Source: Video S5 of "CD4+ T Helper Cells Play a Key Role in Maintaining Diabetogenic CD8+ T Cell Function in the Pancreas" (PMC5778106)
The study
The authors transfer T cells specific for influenza haemagglutinin (HA) into sublethally irradiated InsHA-mCherry mice, whose beta cells express HA, and use intravital two-photon microscopy of the surgically exposed pancreas of anaesthetised mice to follow CD8+ and CD4+ T cells around disease onset.

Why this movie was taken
It is a representative heavily infiltrated area of exocrine tissue (the tissue outside the islets), from fields chosen with no islet visible (more than 600 µm from an islet), at day 8 after transfer. No blocking antibody treatment is mentioned. Green: GFP, Clone 4 CD8+ T cells. Blue: CFP, HNT CD4+ T cells. Beta cells carry mCherry, but no red channel is listed for this movie. Single panel after a title card; 640 × 640 µm field, projection of 177 µm in z. Stacks were taken every 30 s to 1 min; total elapsed time 15.25 min, played at 7 frames/s. No clock is printed.

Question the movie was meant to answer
How do the two T cell types move in exocrine tissue away from islets, and does distance from the antigen source affect their motility?

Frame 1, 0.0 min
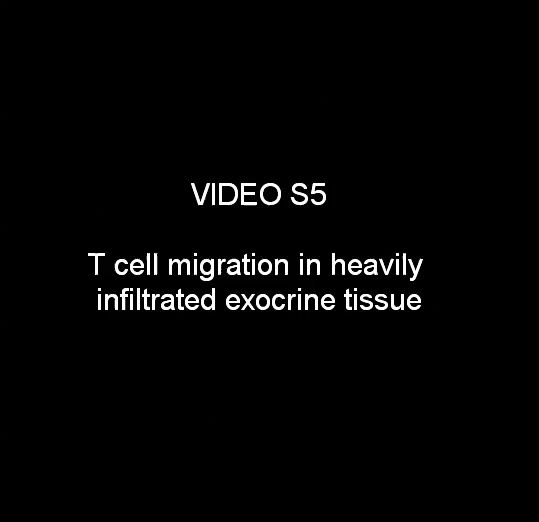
The system is the exocrine pancreas of a living mouse as autoimmune diabetes takes hold. Its acinar cells make digestive enzymes and sit in lobules threaded by ducts, capillaries and thin collagen-rich septa. They are not the target here: the beta cells in the islets express HA. Clone 4 CD8+ T cells (GFP) see HA peptide on MHC class I and can kill beta cells directly, whereas HNT CD4+ T cells (CFP) see it on MHC class II, so they need antigen-presenting cells that have taken up beta-cell material.

In other tissues, effector T cells crawl in an amoeboid way, driven by actin and steered by chemokines and matrix, and strong T cell receptor signalling tends to slow or arrest them. More than 600 µm from an islet, direct contact with beta cells is unlikely, though no beta-cell signal is shown to exclude stray ones, and phagocytes could carry antigen: in this same model, antigen-presenting cells gather around islets and blood vessels at infiltrated sites (PMC5990596). If antigen is what holds T cells back, they should roam more freely here; if inflammation or tissue structure dominates, distance may matter little.

By day 8 the transferred cells have had time to expand and enter the pancreas, and the title card calls this exocrine tissue heavily infiltrated. It shows no cells yet, so their density, shape and motility remain to be seen.

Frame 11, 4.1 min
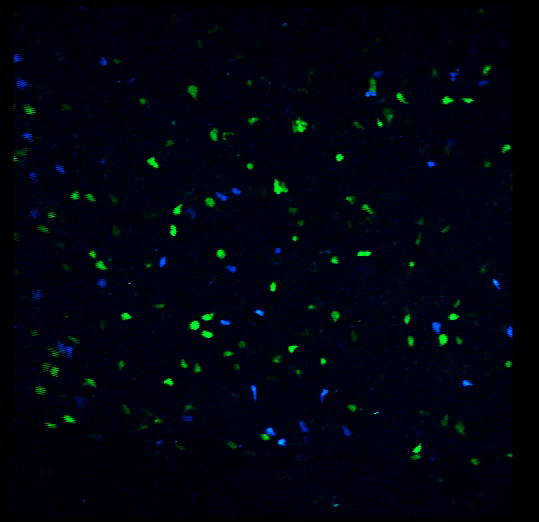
Effector T cells of both kinds have spread through this exocrine tissue, although no beta cells are in view. Clone 4 CD8+ cells clearly outnumber HNT CD4+ cells, by roughly two to one or more. Most cells sit singly, tens of micrometres apart, with only a few pairs and small groups, so there is no dense focus like one expected around a local antigen source. This probably reflects entry from many inflamed vessels, followed by dispersal between acini and along septa. Unequal expansion, recruitment or survival could each explain the CD8+ excess.

Many cells are elongated or irregular, including several tapered CD4+ cells, while others are compact. Elongation suggests crawling and rounding suggests pausing, but one time point cannot show either. A few CD8+ and CD4+ cells lie side by side, but the projection flattens 177 µm of depth, so contact is unproven. The combed outlines along one edge are scan distortion, not protrusions.

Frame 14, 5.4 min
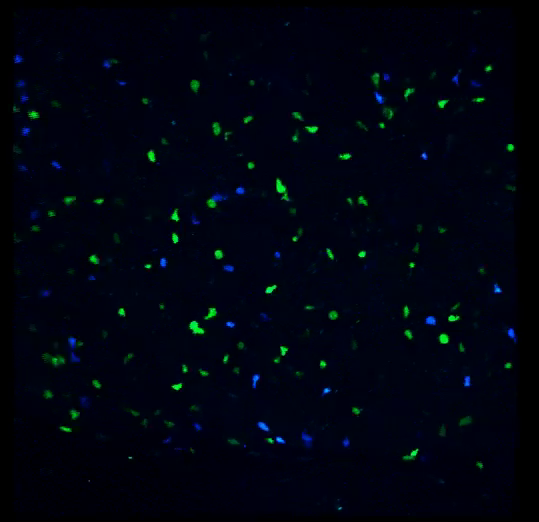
Both T cell types are crawling through the exocrine tissue, but unevenly. The faster Clone 4 CD8+ and HNT CD4+ cells advance about one cell length or a little more, roughly 10–20 µm, in three stacks, or about 1.7 min at this movie's sampling. They head in different directions while some neighbours barely shift, so tissue drift or a shared chemokine gradient cannot explain most of this. One tapered CD4+ cell moves broad end first, trailing a thin tail, as expected of amoeboid crawling with actin driving the front and myosin retracting the rear.

Several compact CD8+ cells stay round and in place, supporting the earlier link between rounding and pausing. Paused cells may be held by adhesion, confined between acini, or receiving antigen signals; the movie cannot separate these.

The small groups are fluid: a CD8+ cluster loosens into separate bodies, two closely spaced CD4+ cells become distinct, and one CD8+ cell reaches a stationary neighbour. These look like passing encounters rather than stable priming clusters, although depth overlap could mimic contact.

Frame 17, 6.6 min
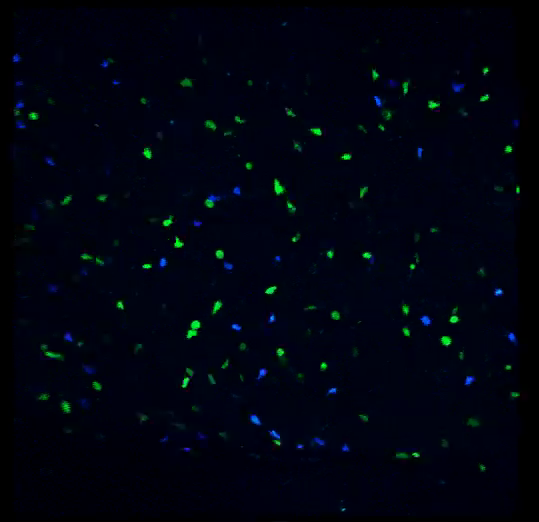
Both T cell types keep crawling, but each interleaves steps with pauses, and contacts range from brief to sustained. Two neighbouring HNT CD4+ cells part widely as one advances roughly 20–25 µm, whereas others move 10–13 µm or hardly at all. Another CD4+ cell briefly splays at its rear, its tail sitting beside a second lobe, then resumes a broad front and thin tail as it advances, probably because the extra lobe retracts.

One Clone 4 CD8+ cell repositions around a round, stationary CD8+ neighbour while remaining beside it. A CD4+/CD8+ pair also stays together, so the earlier "passing encounters" reading does not fit every group. These pairs could exchange signals, share an unlabelled antigen-presenting cell, or merely overlap in depth. Elsewhere, two separate CD8+ cells, more than 20 µm apart at first, crawl together until they touch end to end; their outline resembles a stretched or dividing cell but is a meeting of two.

Some elongated CD8+ cells stay put, so shape alone does not predict motility. Pausing far from islets fits adhesion or tissue confinement, though carried antigen remains possible.

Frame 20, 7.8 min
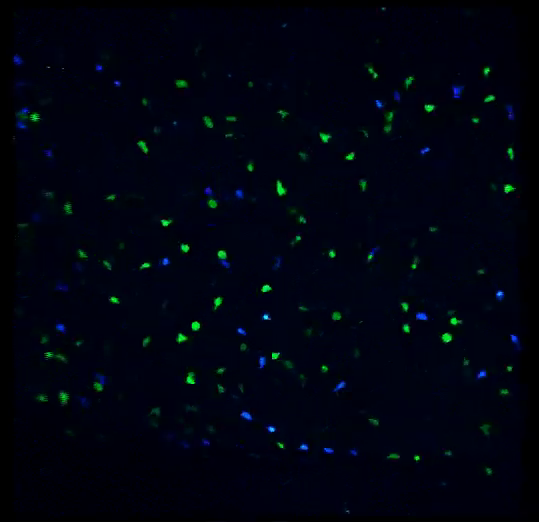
Both T cell types keep migrating at an uneven pace, and part of that movement seems to follow tissue structure. Along the lower tissue margin, HNT CD4+ cells form a chain and move both ways along it: one shifts about 12 µm one way while others go 10–16 µm the other. This fits crawling along a shared surface, perhaps a septum, capsule or vessel wall, rather than up a common chemokine gradient. In this same model, T cells close to exocrine blood vessels align with them and move faster (PMC5990596). Passive transport by blood would be far faster and one-way.

Contacts keep turning over. The Clone 4 CD8+ cell that lingered beside a round neighbour stretches, then pulls away, leaving that neighbour in place, so the encounter was temporary. A CD4+ cell travels about 20 µm to meet or overlap a CD8+ cell, while another mixed pair stays together. The two CD8+ cells that had touched end to end now overlap so closely that they look like one compact body, probably because they lie at different depths or press together. The long-lasting pairs could still reflect carried antigen.

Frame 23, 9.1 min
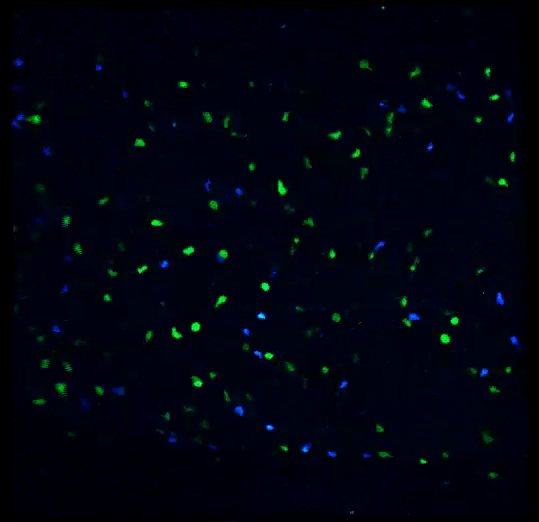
Both T cell types keep patrolling, and their encounters keep turning over. One HNT CD4+ cell overlapping a Clone 4 CD8+ cell slides off and moves about 25 µm away, while the CD8+ cell barely shifts. Another CD4+ cell stretches and pulls away from its CD8+ neighbour. Elsewhere, a CD4+ cell forks while moving only about 10 µm, and a nearby CD8+ cell closes the gap by crawling up to it. One mixed pair persists, its CD4+ partner tucking more closely against or behind the CD8+ cell, so long contacts are the exception among the pairs followed here.

Along the tissue margin, a CD4+ and a CD8+ cell approach each other by roughly 16 and 11 µm. Both cell types therefore seem to use the same two-way path, strengthening the shared-surface reading.

Individual CD8+ cells differ in state: one glides about 12 µm behind a broad front, trailing a tail, while two irregular cells become round with little displacement. Rounding probably reflects retracted protrusions during a pause; TCR-driven arrest cannot be read from shape. No group builds into a stable cluster.

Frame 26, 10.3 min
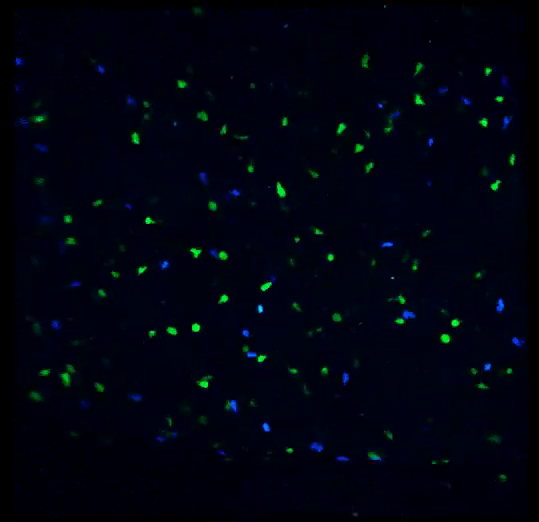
Both T cell types keep crawling, and cells travelling in opposite directions along the tissue margin now meet. An HNT CD4+ cell and the Clone 4 CD8+ cell it was nearing each advance roughly 10–13 µm until they overlap, while two other CD4+ cells move about 12–14 µm along the same margin. This further supports a shared two-way path, although depth could still separate the overlapping cells.

A round, stationary CD8+ cell lengthens toward a nearby CD4+ cell within about half a minute. It has probably repolarised its actin, so compactness can be a reversible pause; whether the neighbour prompted it is unclear.

The long-lived mixed pair begins to slide apart: its CD4+ cell emerges from behind the CD8+ cell but remains beside it. Another mixed pair shifts about 8–9 µm together while nearby cells stay put, so proximity need not mean arrest. Several round CD8+ cells remain in place, leaving motility mixed even far from islets.

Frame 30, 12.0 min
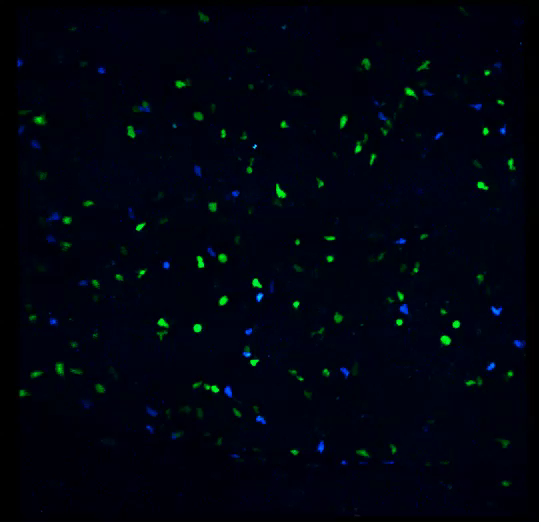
Both T cell types keep crawling and exchanging partners, while round Clone 4 CD8+ cells hold their ground. The fastest HNT CD4+ cells cover about 18–25 µm in four stacks, or about 2.2 min, and mobile CD8+ cells about 14–18 µm, in differing directions. The still round cells rule out tissue drift as the cause.

One CD4+ cell and its overlapping CD8+ neighbour slide apart in opposite directions, ending nearly 30 µm apart. The CD4+ cell nears another CD8+ cell that is advancing toward it, as the group that cell belonged to strings out into three separate CD8+ bodies. Two touching CD8+ cells separate, while two others converge until side by side. The long-lived mixed pair keeps loosening: its CD4+ cell creeps away while its round CD8+ partner stays.

A CD8+ cell retracts its long tail as it glides forward, probably through myosin contraction at the rear. At the margin, the overlapping cells appear to have passed, favouring a shared path over stable contact. Arrest therefore looks specific to individual cells, from adhesion, confinement or carried antigen.

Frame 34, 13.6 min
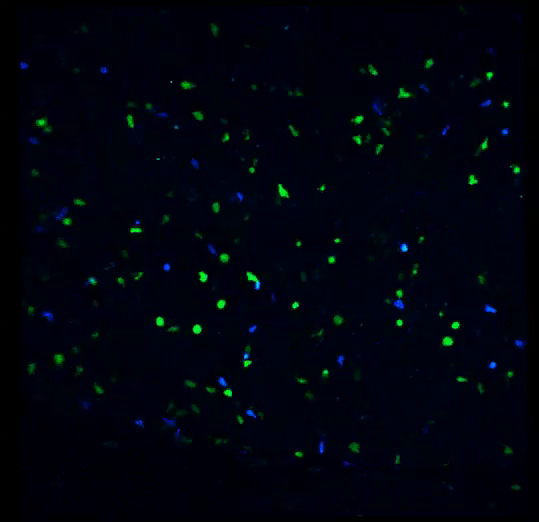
Both T cell types keep interleaving migration with brief encounters, and some now pass closely while still moving. A Clone 4 CD8+ cell and an HNT CD4+ cell approach, overlap, then slide past each other within about two minutes, each travelling roughly 14–17 µm; they overlap clearly in only one or two stacks. Toward the tissue margin, two CD4+ cells also move in opposite directions, by about 24 and 16 µm. Their tracks lie some 20 µm apart, so they show two-way traffic but not one shared path.

Other contacts may last longer. A CD4+ cell advances about 15 µm to a CD8+ cell, which then stretches alongside it, perhaps adhering or squeezing past. A CD4+ cell also stays beside two CD8+ cells as one draws closer; signalling, carried antigen or depth overlap could explain this.

Of two adjacent CD8+ cells, one retracts its lobes and becomes compact while the other resolves a fork and crawls about 15 µm away. Round CD8+ cells elsewhere remain still, so neighbours in the same tissue still differ in motility, and distance from islets alone does not make every cell mobile.

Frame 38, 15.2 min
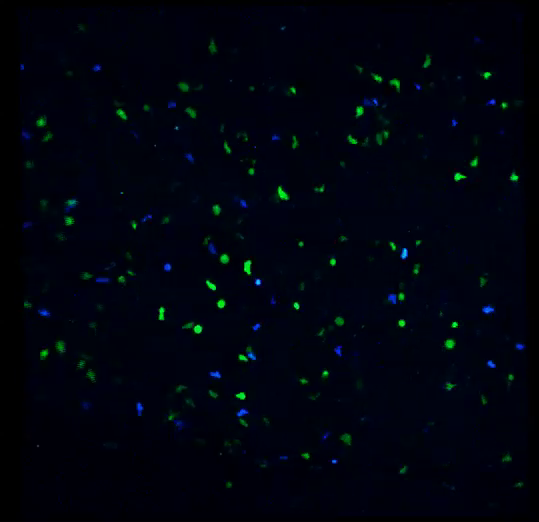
Both T cell types are still crawling and parting as the recording ends, with no sign of a lasting arrested cluster. Three mixed pairs separate: one HNT CD4+ cell slides out from a Clone 4 CD8+ cell to about 20 µm away, an arched CD8+ cell pulls back from a CD4+ cell that barely moves, and another pair moves apart to roughly 40 µm. The CD4+ cell beside two CD8+ cells shifts position but stays, so contact times still vary.

A rounded CD8+ cell lengthens over about two minutes into a bottle, then a waisted shape, as its centre shifts about 10 µm. It has probably repolarised and may be squeezing through a gap, which supports rounding as a reversible pause. Another CD8+ cell crawls about 20 µm up to a round CD8+ cell that stays put. A round CD4+ cell also holds still, so pausing is not confined to CD8+ cells.

Motility is therefore common but uneven far from islets. Whether distance from antigen changes it needs fields nearer islets for comparison.

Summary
HA-specific T cells spread through exocrine pancreas that does not itself express HA, crawl between and along its structures, and mostly meet briefly. At 4.1 min, the first image stack, Clone 4 CD8+ cells outnumbered HNT CD4+ cells by more than two to one and most cells sat apart. From 5.4 min both types migrated in many directions with no common heading, some with a broad front and trailing tail, as expected of actin-driven amoeboid crawling. From 7.8 min, cells moved both ways along the tissue margin, probably on a shared surface. Cells of the same type also met and parted: two CD8+ cells joined at 6.6 min, overlapped like one body by 7.8 min, and were separate again by 12.0 min. Mixed pairs formed, slid past each other and parted (9.1–15.2 min), although one loosened only slowly. The time labels count the title card; the stacks themselves lie about 0.55 min apart, so the fastest CD4+ cells covered 18–25 µm and mobile CD8+ cells 14–18 µm in about 2.2 min up to 12.0 min. Meanwhile, several compact cells shifted only about 10 µm together between 5.4 and 15.2 min, as slow tissue drift would produce. Some rounded CD8+ cells lengthened again (10.3, 15.2 min), so rounding can be a reversible pause. No stable cluster built up.

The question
This movie answers the first part partly. Far from islets, both T cell types crawl with variable direction and frequent pauses (5.4–15.2 min), and their mobile cells overlap in pace. Across the field, CD4+ cells shifted a median of about 8 µm in three stacks (1.7 min) and CD8+ cells about 5–6 µm. Of cells followed for most of the movie, 14 of 57 CD8+ but only 2 of 26 CD4+ ended within 10 µm of their start. The CD4+ cells are therefore somewhat more mobile in this field, but this is one flattened volume; full three-dimensional tracks from several mice are needed. It does not answer whether distance from antigen affects motility, because there is no field near an islet and no antigen-free control. In the same mouse model at day 8, T cells moved more slowly and less directionally inside islets than in exocrine tissue (PMC5990596), but that does not test distance within exocrine tissue. Mobile and stationary neighbours coexist at 5.4, 9.1, 12.0 and 15.2 min, so distance alone does not make every cell mobile. Carried antigen, adhesion and confinement remain possible causes of pausing.

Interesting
1. Some CD8+ cells stop and round up: one crawls nearly 30 µm with a trailing tail up to 9.1 min, then halts, loses its tail and is round from 12.8 to 15.2 min. A nearby CD8+ cell stays round and in place throughout, even as another CD8+ cell moves around it (4.9–7.0 min). This could be antigen-driven arrest, pausing or cell stress. I am confident of the stop and the shape change, not their cause. A calcium or NFAT reporter, a death dye and MHC class I blockade would help separate these.

2. Cells travel both ways along the tissue margin (7.8–12.0 min), suggesting guidance by a septum, capsule or vessel wall. In this model, exocrine T cells near blood vessels align with them and lie against fibronectin fibres, and β1 integrin blockade impairs their movement (PMC5990596). I am moderately sure of the path but not its identity. Collagen second-harmonic imaging and vessel labelling would test it.

3. One elongated, tapered CD8+ cell stays in place from 5.4 to 15.2 min, apart from drift. It may be adhering or wedged in a gap. I am fairly sure it is stationary, assuming it is the same cell. An F-actin reporter, matrix labelling and integrin blockade could distinguish adhesion from confinement.

